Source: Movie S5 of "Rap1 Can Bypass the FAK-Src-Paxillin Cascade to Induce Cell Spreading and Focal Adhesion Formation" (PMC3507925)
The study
The authors trypsinise human A549-Epac1 lung carcinoma cells, keep them in suspension, replate them on fibronectin-coated glass and film them live by epifluorescence. They test what Rap1 does in this process, using siRNA depletion, inhibitors and 007, a compound that activates Rap1 through Epac1.

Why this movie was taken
It is the control for a Rap1A/Rap1B knockdown experiment. The cells were transfected with scrambled (non-targeting) siRNA for 48 hours before replating, and no 007 was added. They stably express GFP-Lifeact, which labels F-actin, shown in greyscale. Single panel with several cells in the field, 20× objective, one frame every 5 min for 3 hours. Filming began about 30 min after plating; the printed clock runs from 30 to 210 min. Scale bar 10 µm.

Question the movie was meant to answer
How do the contact area, outline and edges of control cells behave over time after replating on fibronectin without 007?

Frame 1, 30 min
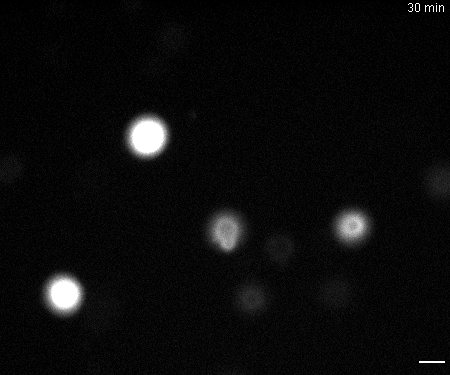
These A549 lung carcinoma cells lost their matrix contacts to trypsin and must now rebuild them on fibronectin. In spreading cells generally, integrins bind the matrix and link through talin and other adaptors to actin. Arp2/3-driven polymerisation then pushes a thin lamellipodium outward, while myosin II tension in the cortex resists flattening. Rap1 promotes integrin activation and also acts on the actin cytoskeleton. Here scrambled siRNA leaves Rap1A and Rap1B in place, and without 007 Epac1 is not pharmacologically activated, so the movie shows how far basal signalling alone takes contact area, outline and edge activity.

At 30 min the cells are still in their suspension form: the brightest are nearly perfect spheres about 15 µm across, with no lamellipodia, filopodia or stress fibres detectable by GFP-Lifeact. Two dimmer cells show F-actin concentrated in a ring, probably the cortex or the rim of a small early contact. One of these is elongated with a bulge on one side, perhaps a bleb or a first protrusion. The cells differ widely in brightness, probably mostly through reporter expression, and the brightest are saturated, hiding their internal actin. Widefield light from the rounded body also blurs the edge, so attachment itself cannot be judged yet.

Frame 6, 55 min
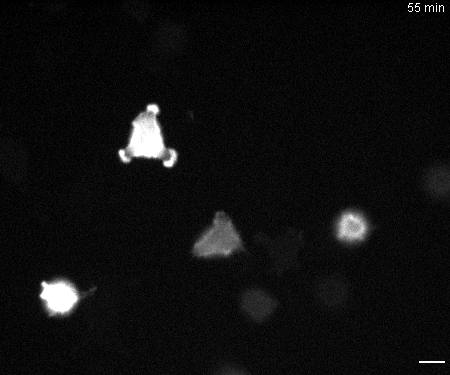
The control cells are starting to spread, but each at its own time and through a few separate protrusions rather than an even rim. The brightest upper cell stays round until 35 min, becomes pointed by 40 min, and by 50-55 min extends three corners tipped with dense F-actin, probably small Arp2/3-driven lamellipodia. Its sides between them stay straight, as expected if adhesions hold the corners while myosin II tension pulls the free edge taut, though neither is labelled. Its body dims near the corners, consistent with thinning.

The central cell is triangular by 45 min. The protrusion it had at 35 min persists as a corner, which favours early protrusion over a transient bleb, although 5-min sampling cannot exclude blebbing. A dim neighbour turns star-shaped. The lower bright cell remains round until 45 min, then grows short spikes and one thin process, while the ring-like cell has only roughened its edge. Basal signalling therefore permits spreading, so far with modest area gain.

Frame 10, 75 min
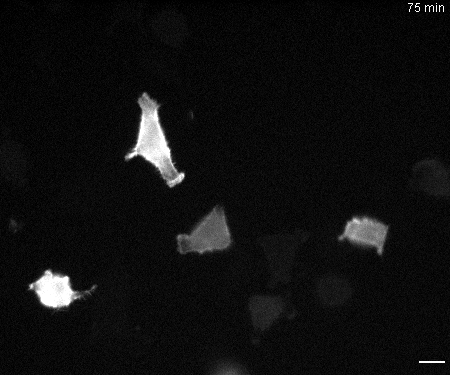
The control cells now enlarge some protrusions and withdraw others, so spreading stays angular and becomes directional. The upper cell lengthens from about 25 to nearly 40 µm as two opposite corners advance behind F-actin-rich tips, probably lamellipodia that partly ruffle. Its third corner narrows to a thin process by 65-75 min. Tension between the two advancing ends may be disengaging that weaker corner. The body drops out of saturation, supporting flattening, and fine spikes along its sides could be retraction fibres or filopodia.

The central cell builds a rimmed lamellipodium at one corner from 65 min and loses the pointed corner opposite by 70 min, so part of its change is displacement rather than added area. The ring-like cell sends out protrusions from 60 min, loses its ring and becomes four-cornered by 75 min, starting later but in the same style. The lower bright cell lags, gaining corners while its thin process persists, and a dim neighbour stays round. Start times still vary widely.

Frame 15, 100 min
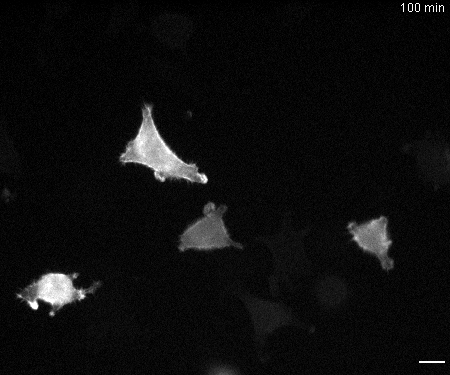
The control cells now mostly remodel the corners they have, building and dismantling protrusions while net area gain stays modest. The upper cell keeps its length near 37 µm. Its lower tip swings outward from 80 min behind an F-actin-rich lobe, while the upper corner narrows and draws back about 4-5 µm. The thin third corner, which I suggested was disengaging, instead gains a dense F-actin tip by 80-85 min and broadens by 100 min, so it was probably re-anchored. F-actin-lined concave edges now join the corners, consistent with contractile cortex pulling between adhesions.

The central cell loses its lamellipodium to a point by 85 min and shrinks by about a tenth by 90 min, then protrudes from the opposite side, so new protrusion only restores the area it had at 75 min. The ring-like cell drops corners by 85 min but keeps extending one process, then regains others. The lower bright cell adds thin lamella beside a still-thick body. Many tips form rounded knobs, probably folded ruffles, though blebs remain possible. One dim neighbour is still round, while the dim cell beside it has spread into a three-cornered form.

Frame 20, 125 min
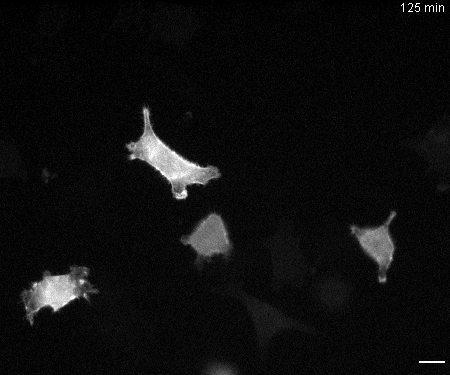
The control cells now mix slow translocation with continued edge turnover, and among the bright cells only the latest spreader clearly gains area. The upper cell shifts its body about 5 µm toward its lower end. Its upper corner thins from a broad cone to a tail about 10 µm long whose tip barely moves, as expected if an old adhesion holds while the cell body pulls away. The third corner also gives ground and splits into small knobs, so the re-anchoring I proposed was at best temporary. The lower tip gains about 5 µm behind an F-actin-rich cap, and a side knob grows from 110 min into a second capped protrusion, probably a ruffling lamellipodium.

The central cell withdraws its upper knobs by 110 min and its side corners later, then sends faint lamella from its underside by 120 min, ending about a tenth smaller. The formerly ring-like cell extends its upper and lower corners about 5 µm into narrow processes. The lower bright cell flattens, its narrow process giving way to a ragged, F-actin-flecked lamella. A dim neighbour elongates on three processes, while the one beside it remains round after 95 min on fibronectin.

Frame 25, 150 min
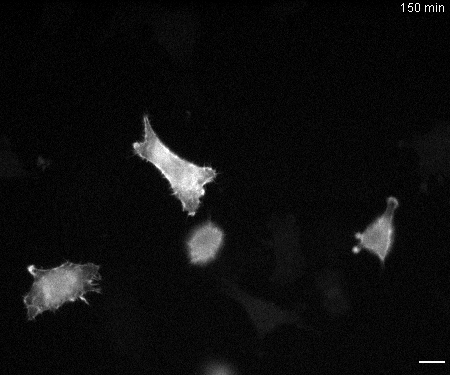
One control cell is dividing and another rounds up, while their neighbours keep spreading or exchanging edges. The dim neighbour that had stayed round since plating elongates from 130 min to about 17 by 10 µm, gathers F-actin across its middle at 140-150 min and becomes two-lobed by 150 min. This fits cytokinesis, in which an actomyosin ring pinches the cell. Its failure to spread probably reflects mitosis at least late on; in HeLa cells, mitotic integrins cannot reinforce new adhesions, which prevents spreading (PMC10104879).

The central cell sends a knobbed process toward the upper cell from 130 min, narrows into a spindle about 27 µm long by 145 min, then collapses within 5 min to a compact body about 18 µm long. Its brighter, blurred outline fits thickening. Mitotic rounding is plausible; loss of adhesion or repulsion also fits, since the upper cell's protrusion came within about 2 µm.

The upper cell advances that lower protrusion about 8 µm, and its tail tip draws in about 3 µm, suggesting a slipping old adhesion. The formerly ring-like cell loses side and lower processes and shrinks until 145 min, then regains area with two round knobs, blebs or ruffles. The lower bright cell still gains area, its lamella becoming more continuous.

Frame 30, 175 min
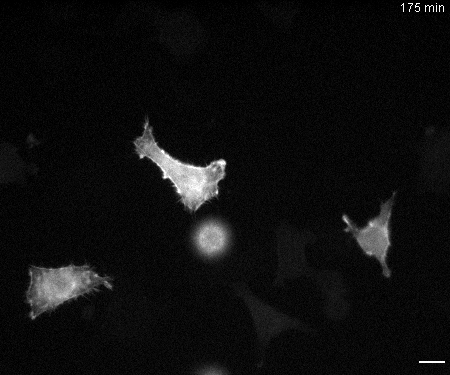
The control cells still turn over their edges with little net gain in area, and the central cell finishes rounding without respreading. By 160 min it is a smooth sphere, its blurred outline fitting a body raised above the focal plane, and it stays that way to 175 min without blebs or new protrusions. Such sustained, quiet rounding favours mitotic entry, but loss of adhesion remains possible: chromosomes are unlabelled and this cell has not cleaved. The dim dividing cell becomes clearly two-lobed from 155 min. Its midline F-actin fades by 160 min and the joined pair lengthens to over 20 µm, so cleavage goes forward, although abscission cannot be judged.

The upper cell redirects its front. Dense F-actin, probably a ruffle, shifts along the margin from 155 to 170 min as the side protrusion gains about 5 µm and the lower tip retreats slightly. Its rear narrows into a neck while the tail tip barely moves.

The formerly ring-like cell keeps regaining area: its two knobs give way to a broad protrusion, then a process about 10 µm long, favouring ruffles over blebs. The lower bright cell tapers at one end behind finer spikes, with little area change.

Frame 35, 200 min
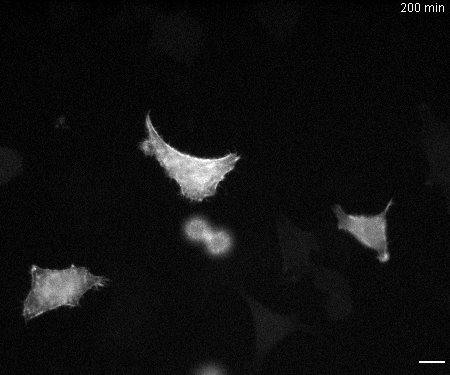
The central cell divides, so its rounding was mitotic. It is still a sphere at 180 min, is indented by 185 min, and forms two lobes that separate by 195 min. Known cytokinesis uses an actomyosin ring to drive such furrowing. The F-actin signal between the daughters at 200 min probably marks the remaining ring or intercellular bridge, and abscission cannot be judged. Both daughters remain round, so adhesion-dependent respreading has not yet begun. This cell's area loss therefore reflects the cell cycle rather than a failure of basal adhesion. The dim daughters, which cleaved about 45 min earlier, are further on: their outlines grow, dim and sharpen by 200 min, probably because they are flattening onto the matrix, though they stay joined.

The upper cell becomes crescent-shaped: its side tip advances about 6 µm, losing its dense F-actin cap by 195 min, while the lower tip retreats about 4 µm. A continuous F-actin-lined concave edge joins side and tail tips, consistent with contractile cables between adhesions. The formerly ring-like cell broadens one process but draws in others, while the lower bright cell mainly remodels its edge; neither clearly gains area.

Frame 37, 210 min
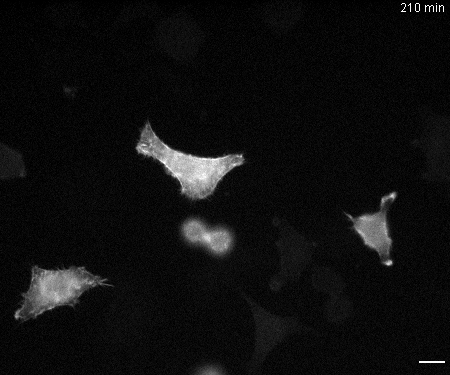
The control cells end the movie still exchanging protrusion for retraction. In the upper cell, the tail I treated as a passive rear becomes active again: dense F-actin fills its outer side at 205 min, where only a small knob stood, and by 210 min this disperses into a broader, thinner lamella. A brief actin burst, probably a ruffle that then flattened, would fit. The tail tip still draws in about 4 µm while the concave F-actin-lined edge persists, so tension probably continues between the ends.

The formerly ring-like cell collapses one broad process to a spike and turns its thin process into an F-actin-capped protrusion. The lower bright cell advances one corner about 3 µm. The central cell's daughters hardly move apart, remain round and keep an F-actin-rich bridge. The dim daughters stay joined at a narrow waist, broader than just after cleavage but without protrusions.

Over three hours, basal signalling thus supported asynchronous, angular spreading followed by continual edge turnover. The two brightest cells reached roughly two to three times and about twice their rounded footprint, while the ring-like cell gained less and two cells divided. Rap1's contribution requires the knockdown comparison.

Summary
After trypsin and suspension, the A549 cells must rebuild their adhesions. In spreading cells generally, integrins anchor F-actin to fibronectin, polymerisation pushes the edge outward and myosin II tension resists. At 30 min the cells are mostly round, without clear protrusions. The upper and central cells become angular by 40-55 min, and the ring-like cell follows from 60 min. The lower bright cell starts spikes after 45 min and flattens mainly between 100 and 150 min. The cells spread through a few F-actin-rich corners, with straight or concave sides that probably reflect contractile cortex between adhesions.

From about 75 min, gain at one corner is often offset by loss at another. The upper cell elongates to nearly 40 µm, shifts its body away from a thin tail, then turns crescent-shaped by 200 min. The ring-like cell repeatedly replaces its processes. Two cells divide. A dim neighbour that never spread elongates at 130-135 min and is two-lobed by 150-155 min; its joined daughters broaden after about 175 min. The central cell rounds at 145-150 min and cleaves at 185-195 min; its daughters are still round at 210 min, with an F-actin-rich bridge. Integrins, myosin and Rap1 activity are not visible here.

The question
This movie answers it partly. Control cells spread without 007, but asynchronously and unevenly. The upper cell ends with roughly two to three times its rounded footprint and the lower bright cell with about twice, while the ring-like cell gains little after 75 min. Outlines change from round (30 min) to angular (75 min), then to tailed, star-shaped or crescent forms (125-210 min). Edges remain active, with small F-actin-capped lobes, probable ruffles, knobs and fine spikes that appear and withdraw. The frames show outline and edge behaviour clearly. Area is less certain because widefield fluorescence shows projected shape rather than contact, early cells are saturated and few cells are bright. The two dividing cells should be scored separately. In the companion movie, scrambled-siRNA cells given 007 look broader and less indented; Rap1-depleted cells without 007 include spiky and spindle forms. With so few cells per movie, Rap1's role needs the quantified comparison.

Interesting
First, two cells divide within the assay after different histories. The central cell attaches and spreads before rounding, so it was probably in late interphase when plated. The dim one stays round until cleavage and may have been plated shortly before or during mitosis; its earlier stage is a guess. Its daughters broaden about 25 min or more after cleavage, probably respreading. Other work reports that Rap1 controls post-mitotic spreading (PMC5505699) and that active Rap1A increases mitotic cell-matrix adhesion (PMC10104879), while kindlin degradation drives adhesion disassembly at mitotic entry (PMC9106588). A Rap1 biosensor with labelled histone, filmed longer, could test Rap1's part here.

Second, the upper cell's narrow tail forms dense F-actin at 205 min and a broader, thinner lamella by 210 min. A rear adhesion site may keep the capacity to protrude, so polarity is weakly fixed. The change is clear, but the mechanism is uncertain. Faster TIRF imaging with paxillin and a Rac sensor, plus local Rac photoactivation, could test it.

Third, cells on the same matrix start spreading at very different times. Mitosis may explain the dim cell that stayed round, but not the late ring-like and lower bright cells, which do not divide here. Recovery from trypsin, integrin levels or Lifeact expression could contribute. Measuring surface integrin and cell-cycle reporters in many cells, with spreading times compared against Lifeact intensity, would separate these.

